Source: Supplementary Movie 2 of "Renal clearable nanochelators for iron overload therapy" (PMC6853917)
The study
The authors attach several copies of the iron-binding drug deferoxamine (DFO) to a small ε-poly-L-lysine backbone, making "DFO-NPs". They study where these go in the body, how they are eliminated, and how they act in mice and rats with iron overload.

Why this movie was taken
It is part of the 24 h biodistribution imaging. It shows the abdomen of a mouse injected with DFO8-NP (about eight DFO per particle); a companion movie shows DFO4-NP. The particles carry the near-infrared dye ZW800-1C, so in the greyscale near-infrared image brighter areas should mean more dye signal. The biodistribution methods use anaesthetised male CD-1 mice and a real-time imaging system (760 nm excitation). Printed labels give the time, from "Real time <1 min" to "24 hr"; intervals are not stated and the view changes between these labels. Dose, injection route and scale for this movie are not given in the text available; no structures are labelled in the two frames seen.

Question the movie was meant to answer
Where in the abdomen is the particles' fluorescence seen, and how does it change over the 24 h after injection?

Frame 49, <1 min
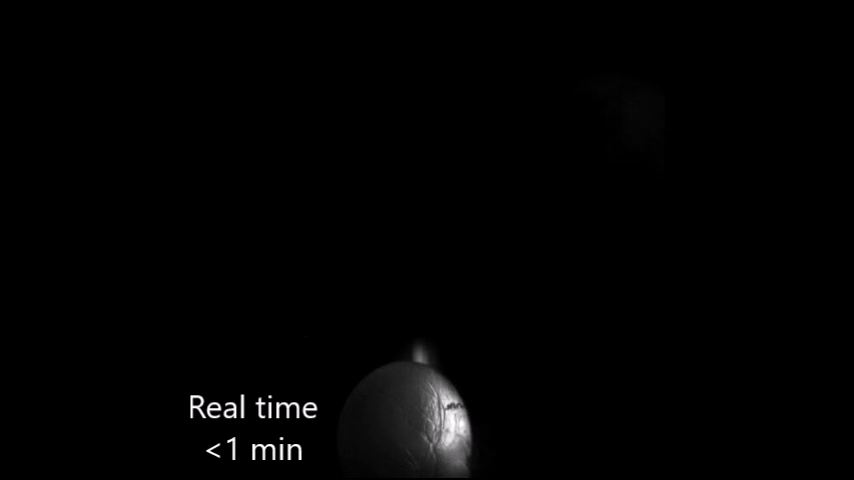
The system is the blood-to-urine route of a mouse, with the liver-to-bile-to-gut route as its alternative. Plasma carries a small solute through the glomeruli if it is compact enough to be filtered; the ureters then carry urine to the bladder. Larger, protein-bound or phagocytosed particles tend instead to stay in blood, liver and spleen, or leave in bile. DFO binds ferric iron tightly, so the route taken by DFO8-NP affects whether captured iron leaves the body or lingers in tissue. The ZW800-1C signal reports the dye-tagged backbone; it does not show iron binding, or whether the dye is still attached.

The injected dye is now entering the abdomen. At first no tissue gives any signal at this display setting; then a taut dome with branching vessels, probably the urine-filled bladder (an exposed testis is possible), lights abruptly together with a short midline streak at its headward edge, probably a large vein. Because the dome was invisible until then, most of its glow depends on the arriving dye rather than on stray excitation light alone. The kidneys are still dark, so this cannot reasonably be excreted dye. Its wall vessels are darker than the bright flank beside them, as if light from dyed veins behind or beside it were shining through or off the wall.

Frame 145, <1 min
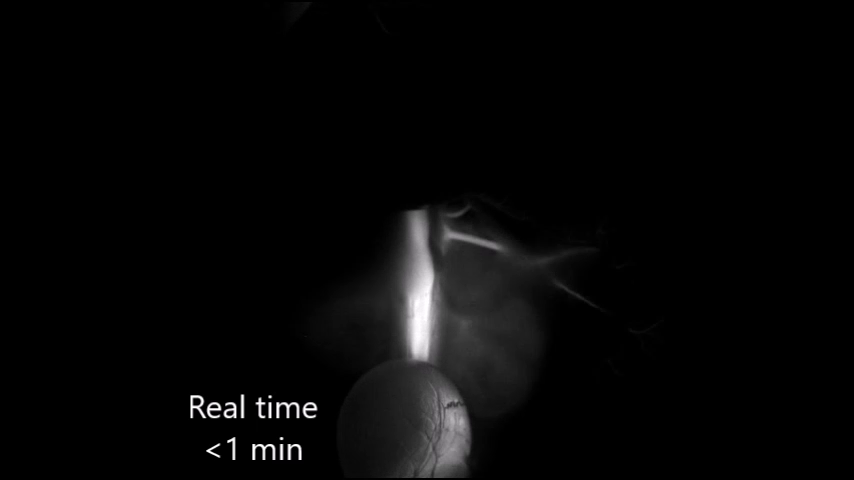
The injected DFO8-NP bolus is now making its first pass through the circulation, appearing first in venous return and then in what look like arterial branches. A broad midline vessel, probably the inferior vena cava, fills from beside the dome toward the head and brightens; its abrupt upper end stays put, so overlying tissue probably hides the rest. That order fits injection into a caudal vein, with dye carried to the heart. Only later do thin branching vessels beside it light up, probably mesenteric arteries, after the bolus has crossed the heart and lungs. Rounded tissue flanking the vein then glows faintly, consistent with dye entering organ capillaries; kidney or bowel are both possible.

The dome brightens as the vein fills, its shaded side roughly doubling, and then falls back while its wall vessels stay dark. A rise and fall on this timescale, before the flanking organs have filled, fits light borrowed from dyed veins tailward of or behind it, which would clear first as the bolus moves headward. Excreted dye should accumulate instead. This is delivery by blood flow; filtration is not yet shown.

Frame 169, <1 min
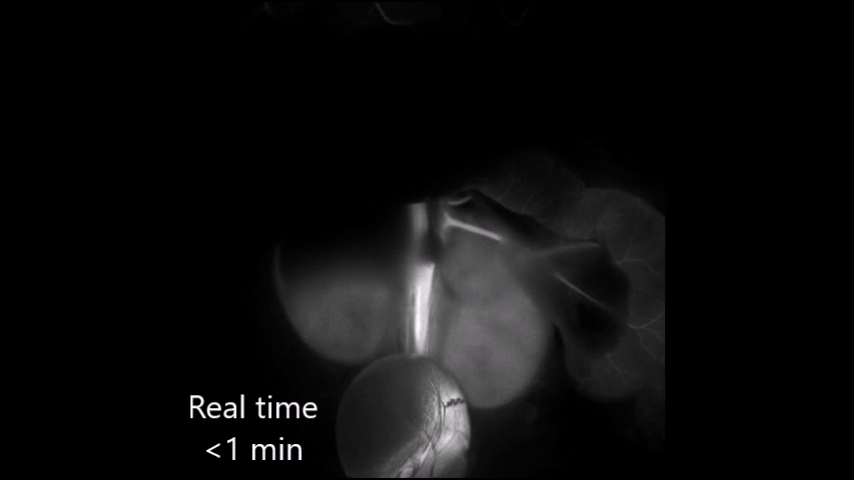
The bolus is passing from the great veins into the organ capillaries, as expected once the left heart has pumped it into the arteries. Two smooth, rounded organs on either side of the vena cava brighten steadily. Their pairing, with the one on the animal's right nearer the head (if this is a ventral view), makes kidneys the best reading, which I left open before. A smaller lobe above the left one is unidentified. Bowel loops follow more faintly, with bright vessels branching over their walls.

The vena cava narrows its bright stream and dims headward of a sharp step near kidney level. Probably the injected plug is ending, and renal veins, still carrying little dye, are pouring in and diluting it. Overlying tissue might contribute.

The upper abdomen stays dark; mostly portal-fed liver would fill later, or may absorb the light. The dome's flank brightens, but its vessels remain dark and tissue shifts at that moment, so urinary dye is not shown. The kidney glow could still be blood alone.

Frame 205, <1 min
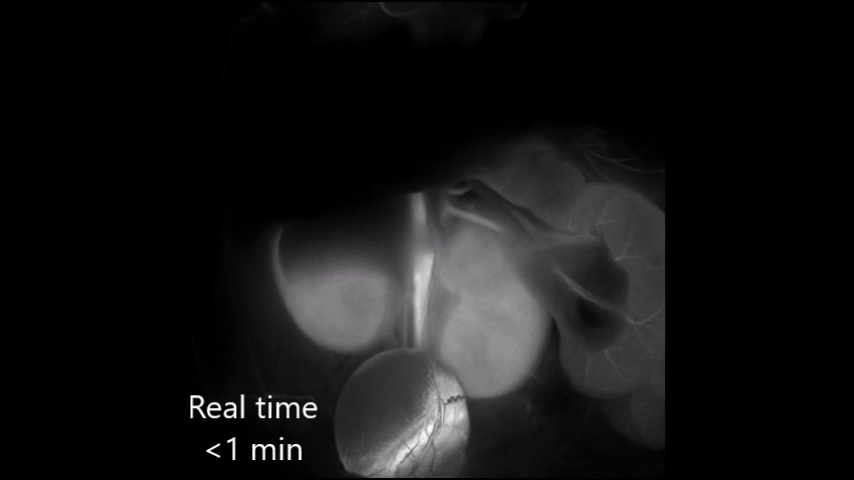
The bolus has left the lower vena cava and is spreading through the organs, with dye now returning through the renal veins. The vena cava below the kidneys dims and narrows as the injected plug runs out. Meanwhile the dark notch just headward of the step fills in and that segment brightens, as expected if renal blood, earlier almost dye-free, now carries dye after crossing the kidneys. This supports the dilution reading.

Both kidneys first gain and then roughly hold while the sharp artery-like vessel beside the left one loses its contrast. Filtered dye collecting in the tubules would do this, but bowel gains as much or more, so capillary and interstitial filling could contribute. The last jump in kidney brightness is shared by nearly every tissue and the dome at once, so illumination or exposure probably explains much of it.

During one brief shift, probably a breath, the dark edge slides tailward over the right kidney and vena cava, then retreats. It is therefore probably liver hiding them; its darkness may reflect light absorption, so absent hepatic uptake is unproven. The dome's vessels remain dark, and dye in urine is still not shown.

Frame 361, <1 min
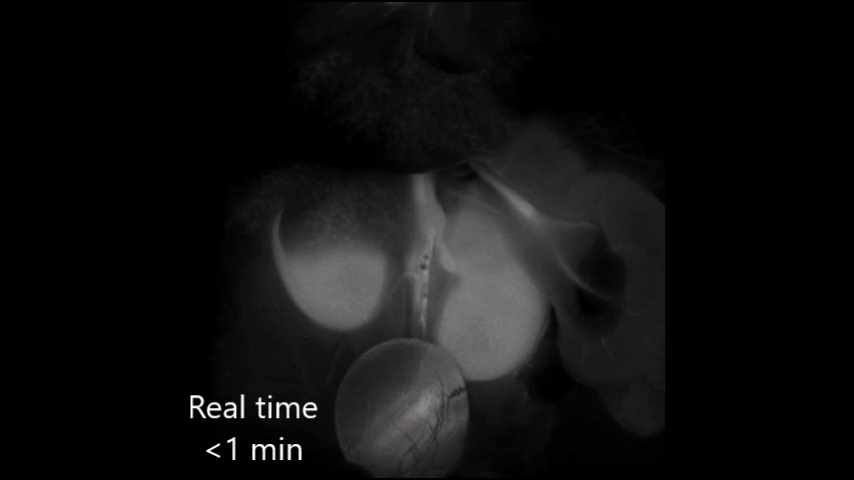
Dye is now returning from the organs by vein, and gut drainage is carrying it into the liver. A short branch between the left kidney and the vena cava lights up at the earlier step, as a dye-filled left renal vein should, which supports the dilution reading. The oblique vessel running from the bowel to the liver edge, dark before, brightens while the bowel's arterial branches fade; it is probably a portal tributary. A fine, lace-like glow then spreads through the dark upper abdomen, as expected if the liver's mostly portal supply fills its small vessels and sinusoids. This shows delivery, not uptake by liver cells.

Late on, a bright surge enters the lower vena cava with round dark spots that creep headward, perhaps air bubbles from a flush.

The bowel loses more than half its signal while the kidneys lose about a fifth and become more uniform, favouring filtered dye in tubules without proving it. Within the dome, an oblique band of glow nearly doubles and then fades while the flank dims steadily. A glow that shifts and passes like this fits light from dyed vessels nearby, not urine gathering dye.

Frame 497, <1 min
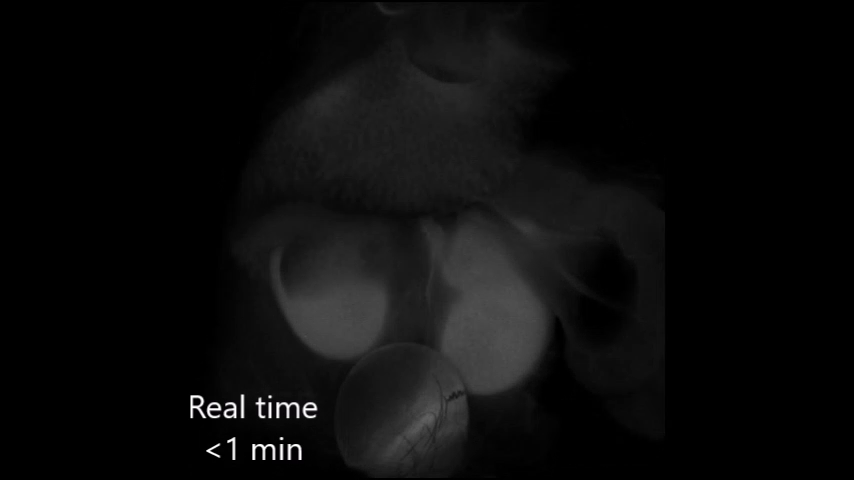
The dye is mixing through the blood and filling the liver's fine vessels, while the kidneys hold more of it than the veins that drain them. The liver's lace-like glow spreads and blends into fine, even speckle, also over the lobe covering the right kidney. It brightens severalfold while every other tissue dims, so this is real filling, as expected when dye moves from portal branches into the sinusoids between them; hepatocyte uptake or bile secretion is not shown.

The lower vena cava, briefly brighter than the kidneys, shrinks to a thin stream along its left side and then nearly fades, probably poorly mixed laminar flow from a late flush. Its dark spots creep headward and disappear, so if they are bubbles they are not firmly stuck to the wall.

Kidneys, bowel and dome dim together by similar fractions, so a change in illumination or exposure probably explains most of that fall. The midline veins fade more than the kidneys, which fits dye held in tubules, but the bowel keeps pace with the kidneys and adds no support. Urinary dye remains unproven. A late shift, probably a breath, slides the liver tailward.

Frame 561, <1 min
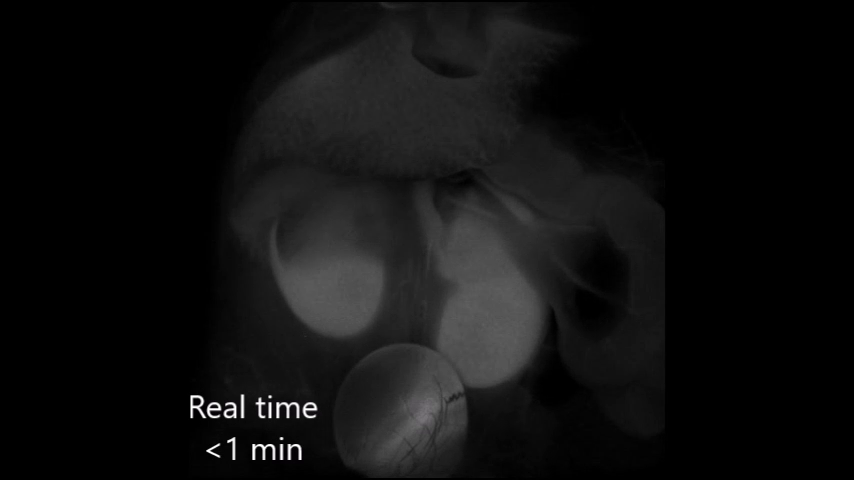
The dye is still filling the liver while the kidneys hold clearly more than the rest. Once the breath ends and the liver slides back headward, the kidneys match their earlier resting brightness, but the liver gains nearly a fifth and its speckle smooths, as expected while its sinusoids continue to fill and even out.

The left renal vein region stays bright and continues headward as a stream along the left side of the dark midline, while the lower vena cava carries only faint streaks. Dye-rich renal blood is probably running beside dye-poor hindquarter blood before the two mix.

The unidentified lobe matches the left kidney's glow and meets it at a midline-facing notch. It may be that kidney's upper half, with the notch as its hilum.

The dome's flank only regains what it lost during the breath, so it is not evidence of urine. Dark wall vessels argue against dye-rich blood there, but cannot by themselves exclude dye in urine behind them.

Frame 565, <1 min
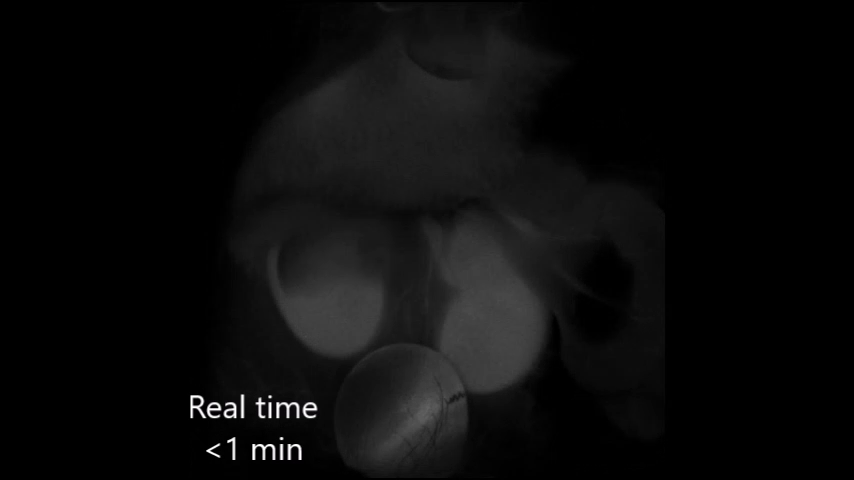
The dye's distribution has barely changed: the kidneys still hold clearly more than the liver, bowel and midline veins. What moves is probably another breath. The liver slides tailward, as a descending diaphragm would push it, and the right kidney is carried well tailward with it while the left kidney shifts only slightly. The dark lobe travels further than the right kidney beneath it and covers more of its headward part, supporting the reading of liver lying over that kidney.

Kidneys, liver, bowel, renal vein and dome all dim, mostly by about a sixth to a third. The dome loses about a fifth although it stays put, so an illumination or exposure change explains this better than clearance or organ depth alone, and the liver's lost speckle may be motion or focus rather than even mixing.

The bright stream headward of the left renal vein is narrower, with only hair-thin streaks in the lower vena cava. Less dye-rich renal outflow is possible, but the liver also covers more of it. The dome gains no signal, so urinary dye remains unproven.

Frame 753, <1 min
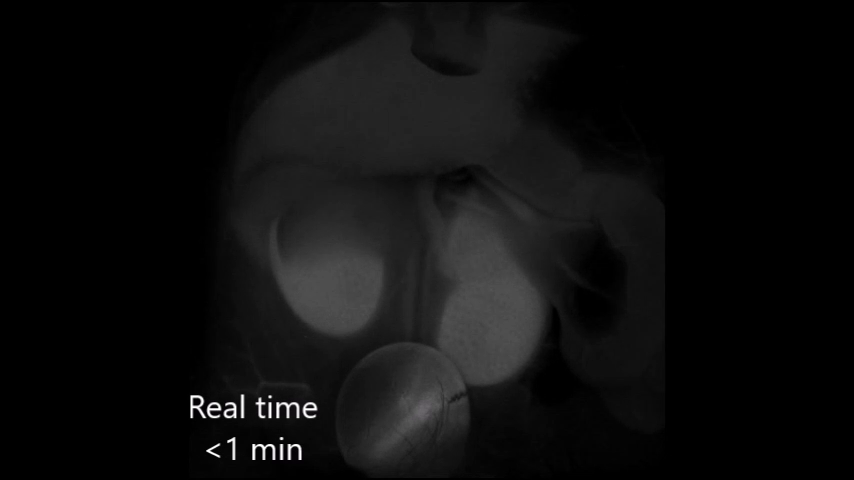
Dye is beginning to even out: the liver finishes filling, the kidneys' venous return loses its lead, and the hindquarters' return carries more dye. As the breath ends, the liver and right kidney move back headward and both kidneys regain brightness, so their earlier dimming was not clearance. The liver rises to about half the kidneys' brightness and levels off, as expected once its blood space carries the same mixed plasma as other organs.

The stream headward of the left renal vein is briefly bright and ragged-edged, then fades toward the level of the midline blood beside it. Meanwhile the lower vena cava replaces its hair-thin streaks with two broader, faint bands separated by a dark line. Those bands probably are tributary streams from the legs and tail that run side by side, now returning recirculated dye, though residual injectate is possible. Thin branching vessels also become visible in the flank below the right kidney, consistent with dye reaching body-wall circulation, or with sharper focus.

The kidneys stay brightest while renal venous blood fades, favouring retention of filtered dye in tubules. The dome shows no sustained gain, so urinary dye remains unproven.

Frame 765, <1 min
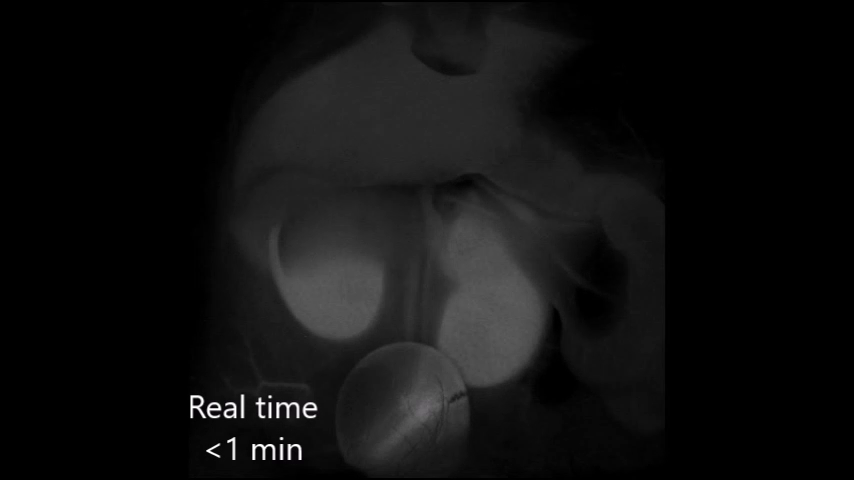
The dye's distribution is holding steady through another breath, so this interval adds little to the excretion question. The liver edge and right kidney move tailward together, with the left kidney shifting less, then mostly return. The kidneys dim during the excursion and recover afterwards, again pointing to depth or illumination rather than clearance. They still outshine the liver, bowel and veins, as expected if the tubules hold filtered dye, although dye in renal blood must contribute.

The paired faint bands in the midline, and the dark line between them, survive the breath almost unchanged. That persistence fits steady side-by-side venous streams, but I should add an alternative to my earlier reading: the line could be the boundary between the vena cava and the neighbouring aorta.

The dome's glowing strip changes shape while its outline stays still and its vessels stay dark. Shifting surface light explains that more easily than urine filling, so urinary dye remains unproven.

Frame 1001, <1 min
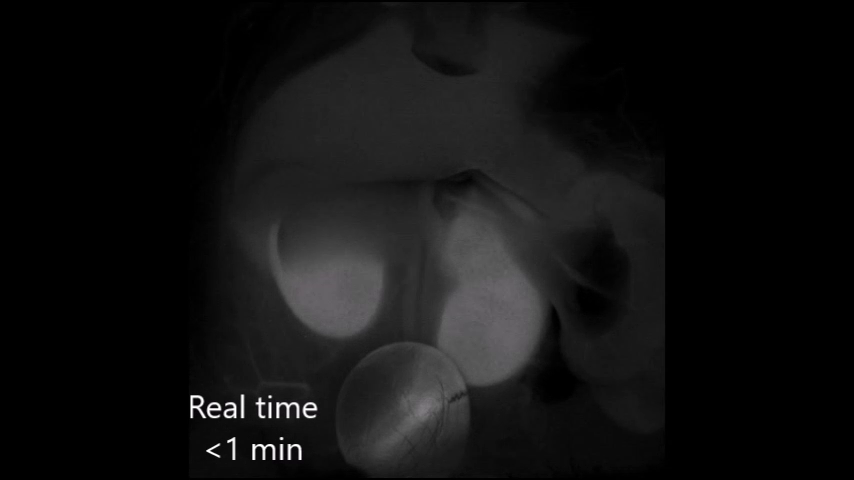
The mouse's blood is now losing dye relative to its kidneys, as expected if plasma dye is being filtered and spreading into tissue. After its plateau, the liver starts to fade while the kidneys, bowel, flank and dome all rise somewhat together. The shared rise is probably exposure or illumination, so it is not kidney gain, but the liver's opposite course is not explained that way: relative to the kidneys, its resting glow falls by about an eighth. A liver whose cells were taking up the dye should gain, so its earlier signal was probably mostly blood.

The renal outflow stream beside the left kidney keeps losing contrast, though it still slightly outshines the midline tissue next to it, and the dark line between the paired midline bands becomes shallower. The renal veins therefore no longer return blood much richer in dye than the rest. A kidney that merely contained dyed blood should fade with its veins, so this modestly strengthens the filtration reading.

Two breaths carry the liver and right kidney tailward and back and dim the organs briefly; neither dip is clearance. The dome's dark vessels and glowing strip are essentially unchanged, so dye reaching the bladder is still not shown.

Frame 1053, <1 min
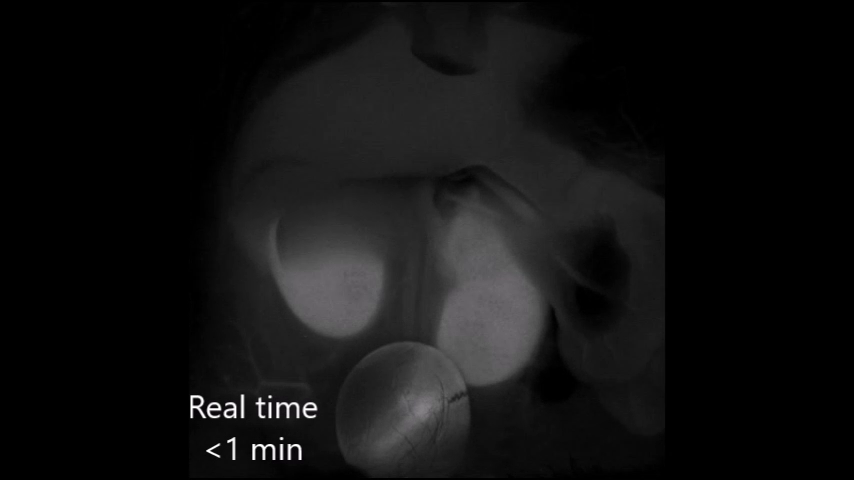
The mouse's kidneys are holding their dye while the blood stays nearly mixed, and the liver continues its slow loss. Both kidneys and the outer bowel keep their brightness, but the liver, at the same resting position, fades a little further against them. This fits falling plasma dye in a blood-rich organ rather than hepatic uptake; a small bowel shift does not affect that comparison. The midline bands remain faint, with the dark line between them, so neither venous stream is gaining a clear excess of dye.

The kidneys' glow stays broad, without a bright centre at the left kidney's notch or a bright ureter leading tailward. If the tubules hold filtered dye, it has probably not yet collected visibly in the renal pelvis. Filtrate must first travel the length of the nephron, so a delay would be expected, although overlying kidney tissue could hide the pelvis. The dome's dark vessels and glowing strip are unchanged, so urinary dye remains unproven.

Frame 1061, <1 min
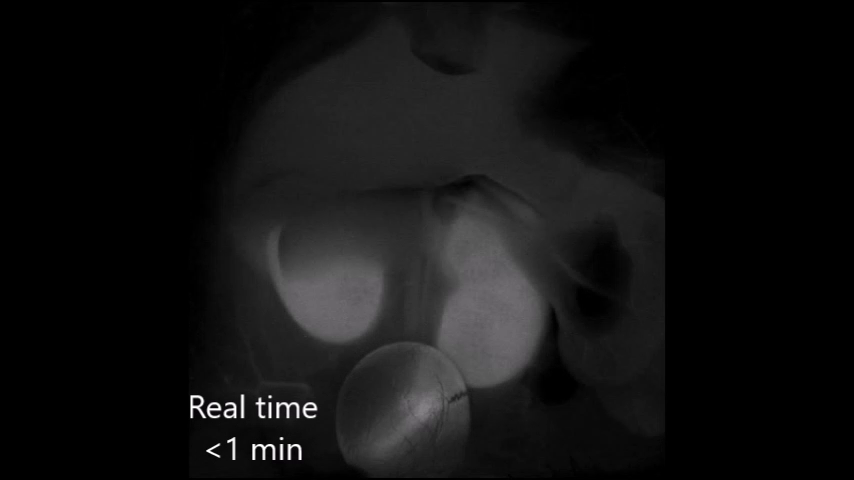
The kidneys still hold clearly more dye than the liver, bowel and midline veins, and the main event is another breath rather than a new step in handling. The liver and right kidney slide tailward together, as a descending diaphragm would push them, then return only part of the way; the left kidney barely moves. During the excursion, the bright crescent beside the dark lobe widens along the right kidney's outer margin. The crescent is therefore probably kidney exposed past the liver's edge, not a separate dye-filled structure, which supports the reading of liver overlying that kidney.

The kidneys, liver, bowel and flank all dim at the peak of the excursion and all regain their earlier brightness before the organs are fully back in place, so no clearance is shown in this breath. The midline streams remain faint, and no bright renal pelvis or ureter appears. The dome shows no lasting gain, so dye in urine remains unproven.

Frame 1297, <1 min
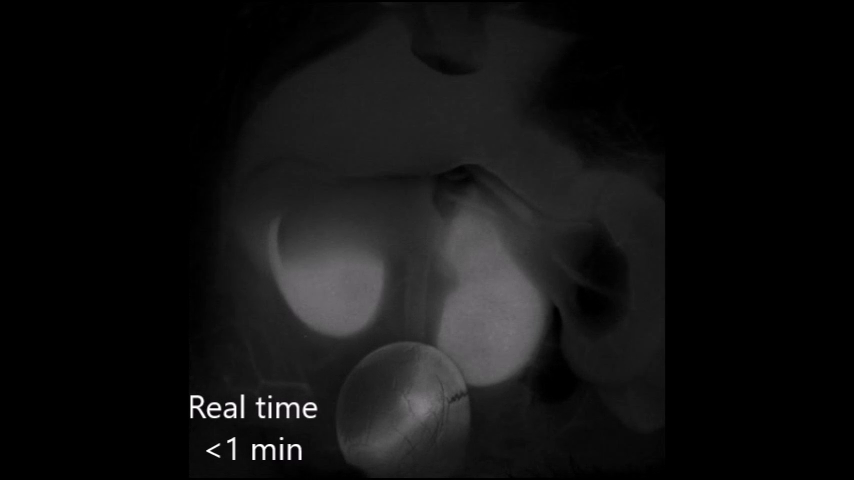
The mouse's liver is losing dye while its kidneys keep theirs, and the remaining differences between venous streams are fading. The previous breath finishes relaxing, then three more carry the liver and right kidney tailward and back while the left kidney hardly moves. Both kidneys dim at each peak and recover fully, so those dips are not clearance.

Compared at rest, the liver falls steadily from nearly two-fifths to about three-tenths of the kidneys' brightness, whereas the bowel nearly keeps its share. A sinusoid-rich liver should follow plasma most closely, so this fits dye leaving the blood by filtration and by spreading into tissue fluid; it argues against early trapping by liver cells.

The dark line between the midline bands largely fills in, as expected if it was a dye-poor stream now receiving recirculated dye, and less easily explained by a fixed gap between vena cava and aorta. No bright renal pelvis or ureter has appeared. If the tubules hold filtered dye, it has not visibly begun to drain; the dome's unchanged dark vessels and glowing strip still leave urinary dye unproven.

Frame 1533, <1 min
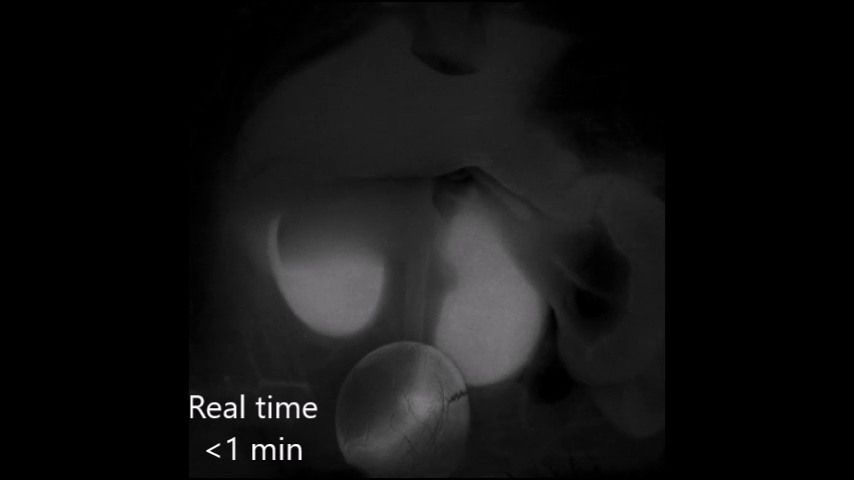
The mouse's kidneys keep their dye through four more breaths while the liver slowly loses more of its own. In each breath the liver and right kidney move tailward together and both kidneys dim, then position and brightness recover almost fully. The organs rest several times longer than each excursion lasts, so each inspiration is probably short and followed by a pause, as is common in anaesthetised rodents. The resting views are therefore the fair comparison: in them the kidneys end slightly brighter, the bowel and flank rise by similar small amounts, and the liver ends slightly dimmer. An exposure change could lift several tissues together, but not lower the liver at the same time, so falling plasma dye is the better explanation.

The paired midline bands merge into one broad, faint band, and the renal outflow stream beside the left kidney blends into the neighbouring tissue. Renal and hindquarter blood now probably carry similar dye levels.

Neither kidney develops a bright pelvis or ureter, and the dome gains no signal. Retention of filtered dye in tubules remains the best reading; passage into urine is still unproven.

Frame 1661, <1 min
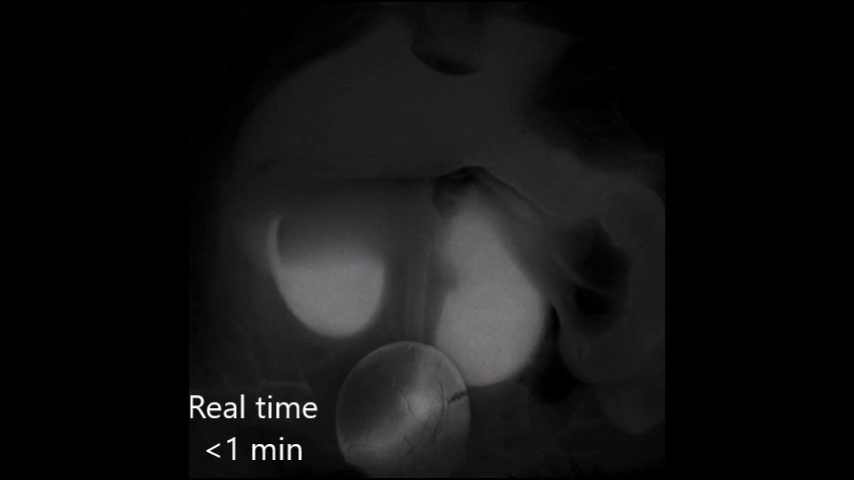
The mouse's kidneys are still holding dye well above the liver, bowel and midline vessels, with no new step in its handling. One full breath carries the liver and right kidney tailward and back, as far as earlier ones, and both kidneys dim and then recover to slightly above their starting brightness.

The bowel beside the left kidney changes shape after that breath and does not return. This movement is therefore not simply the reversible breathing excursion; gut muscle contraction or passive settling is possible. The outer bowel keeps its brightness, whereas the liver creeps slightly lower against the kidneys, continuing its slow loss of what is probably plasma dye.

The midline now shows one broad, faint band without a separate leading stream, as expected of nearly mixed blood. Neither kidney shows a bright pelvis or ureter, and the dome's vessels stay dark over an unchanged glow. Tubular retention remains likely, while delivery into urine is still unproven.

